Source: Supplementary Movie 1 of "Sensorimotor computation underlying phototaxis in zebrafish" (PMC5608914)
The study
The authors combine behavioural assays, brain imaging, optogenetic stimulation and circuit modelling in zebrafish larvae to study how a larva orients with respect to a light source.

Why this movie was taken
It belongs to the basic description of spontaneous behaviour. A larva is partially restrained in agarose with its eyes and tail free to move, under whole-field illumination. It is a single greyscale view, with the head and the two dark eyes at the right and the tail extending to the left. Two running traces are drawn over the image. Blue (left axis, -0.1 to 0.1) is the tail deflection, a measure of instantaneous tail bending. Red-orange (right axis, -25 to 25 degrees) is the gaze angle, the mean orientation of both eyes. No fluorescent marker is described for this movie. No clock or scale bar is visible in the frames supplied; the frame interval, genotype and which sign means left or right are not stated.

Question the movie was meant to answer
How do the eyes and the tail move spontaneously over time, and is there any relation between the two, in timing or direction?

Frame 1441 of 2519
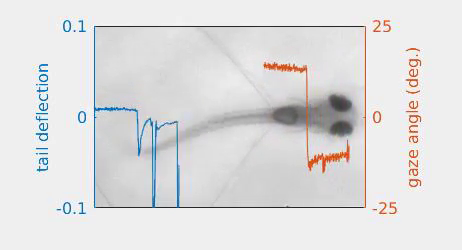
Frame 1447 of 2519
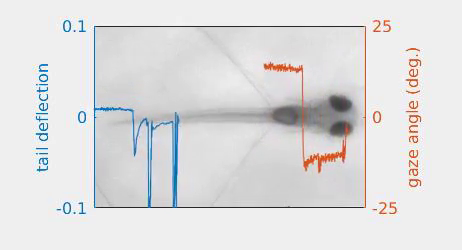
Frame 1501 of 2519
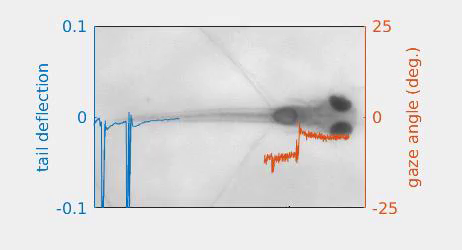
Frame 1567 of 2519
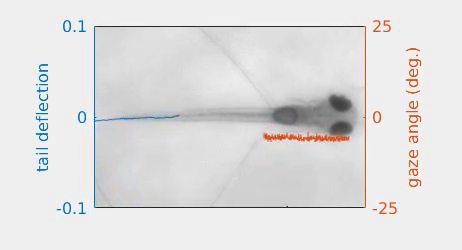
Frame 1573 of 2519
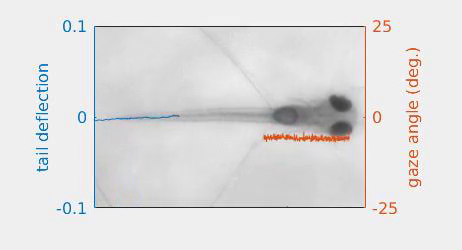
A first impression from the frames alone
Gaze climbs in a staircase through centre, one step per tail event, whatever the tail's direction. Three tail events each leave gaze at a more positive level: about -11 to -5 after the negative beats (1441-1501), -5.5 to about +2 with the two-sided bout (1579-1615), and about +1.5 to +3 with a small tail jerk (about 1610-1653). The tail signs differ (negative, both, negative-going), yet the steps all go the same way. Each begins with a large transient that is mostly lost (peaks near -2, +8 and +7), whereas full saccades lose a smaller share of their jump. The head does not visibly rotate. Inference: these look like small saccades with a strong pulse and a weak held step, or swim drive partly resetting the position integrator toward centre. This behaves differently from the two-state alternation seen elsewhere in the movie.

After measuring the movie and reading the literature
Small eye jumps during swims, no clear staircase
In one tethered zebrafish larva, three of five tail movements in a short run came with small eye jumps to the left and two with movements to the right, so the apparent one-way staircase does not hold, and small swim-linked eye jumps with or against the turn are already described.

What cannot be tested comes first. This is one larva and five tail events; no other movie of the paper shows eyes with tail; there are no neural data; saccadic speed could not be measured from every fifth frame. Cause is therefore open.

A larva with free eyes and tail normally flips its gaze left and right every several seconds. The first reader saw a stretch where gaze climbed leftward through centre, one step per tail event, whichever way the tail went.

I rebuilt both drawn curves. The three leftward changes exist: about -10.5 to -5, -6 to +2, and +1.5 to +3 degrees. But two tail events were left out. A strong rightward beat at frames 1410-1416 pulled gaze briefly right with no held change, and a rightward jerk at 1583-1587, inside the supposed climb, came with a rightward fall of about 3 degrees. So gaze went left in 3 of 5 events, and with the tail in 3 of 5. The staircase is not one-way. The larger proportional loss after each jump is real (15-25%, about 40%, 55-68%, against 5-12% in seven of eight full saccades), but only one of the three is mostly lost.

The head did not yaw by more than 0.6 degrees in the sampled frames; the method recovered imposed rotations. It did shift forward by about one pixel at frame 1586, so the rightward fall there may be partly mechanical, although gaze stayed low after the head returned. In the image, both eyes move in the first leftward step and the left eye moves in the second. The third has no independent check, because the drawn line covers the left eye and the fit disagrees with the trace.

The best reading is small saccades of mixed direction in a run of swimming (about 65%). Swim drive toward centre is not excluded (about 20%): gaze ended nearer zero after 3 of 5 events, unchanged after one strong beat, and farther after the last; after the first step it drifted away from zero.

The paper describes low-amplitude secondary saccades tied to bouts, plots small central gaze peaks in one fish (Fig. 1c), a low-amplitude shoulder of reorienting saccades (Supplementary Fig. 1e), and a similar sequence at the end of Supplementary Fig. 1d. A reviewer raised such small movements. PMC7618497 reports small swim-linked saccades both with and against the body movement.

What remains is one event: a leftward shift during a large rightward bend, given back by the left eye and apparently kept by the right. The right eye is hidden afterwards, so this is inference. Raw 200 Hz per-eye data over many bouts would settle it.

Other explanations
Swim drive partly resetting gaze toward centre: for, held gaze is nearer zero after 3 of 5 events (B, C, D). Against, unchanged after the strong beat A, farther after E; after B gaze drifts from -5.0 to -6.0, away from zero, in about 110 frames. Five events cannot separate this from chance. About 20%, not excluded.
Disjunctive saccade in B (left eye returns, right eye keeps the shift): left-eye return is seen (about -18 to -12 to -17), right-eye hold only inferred from the trace. About 30% for B alone; compatible with the main reading.
Compensatory efference-copy drive: fits the sign of B and E, not A, C or D; a held step is not expected. About 7%.
Mechanical movement or eye-tracking error: yaw excluded for the sampled frames; a 1 px forward head shift exists at 1586, so D could be partly this (about 30%, although gaze stayed low after the head returned). E about 20%. B and C about 3%.

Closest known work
Nearest: PMC7618497 (opened). It reports that all larval saccade types are usually accompanied by a swim, that conjugate saccades over 20 deg rarely are in tethered fish, and that small conjugate saccades go with turns or against small (<10 deg) body rotations. Same: small swim-linked gaze jumps with or against the tail. Left as new: only B, one event, where gaze went against a large tail bend.
PMC8209155 (opened): conjugate, monocular, convergent and divergent saccades in larvae, so one-eye-dominated steps are known; no tail in the passages read.
PMC5050213 (opened): disconjugate saccades and drifts in the dark; no swim-linked steps in the passages read.
PMC6216112, PMC9780284 (abstracts only): efference-copy compensatory eye movements in Xenopus.

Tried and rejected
The first head registration missed an imposed 3 deg rotation and was discarded; redone with a working control. The first per-eye fit was corrupted by the red trace; the second was tested by pasting overlay masks on clean frames, and angles with large errors (tens of degrees for the right eye at 1501-1576) were not used. A possible high-vergence state at about 1700-2060 was not claimed: the left eye is partly covered (bias -3 to -5 deg), and vergence also grows late in ordinary fixations. My earlier statement that centring fails as a rule was withdrawn: 3 of 5 events end nearer zero.

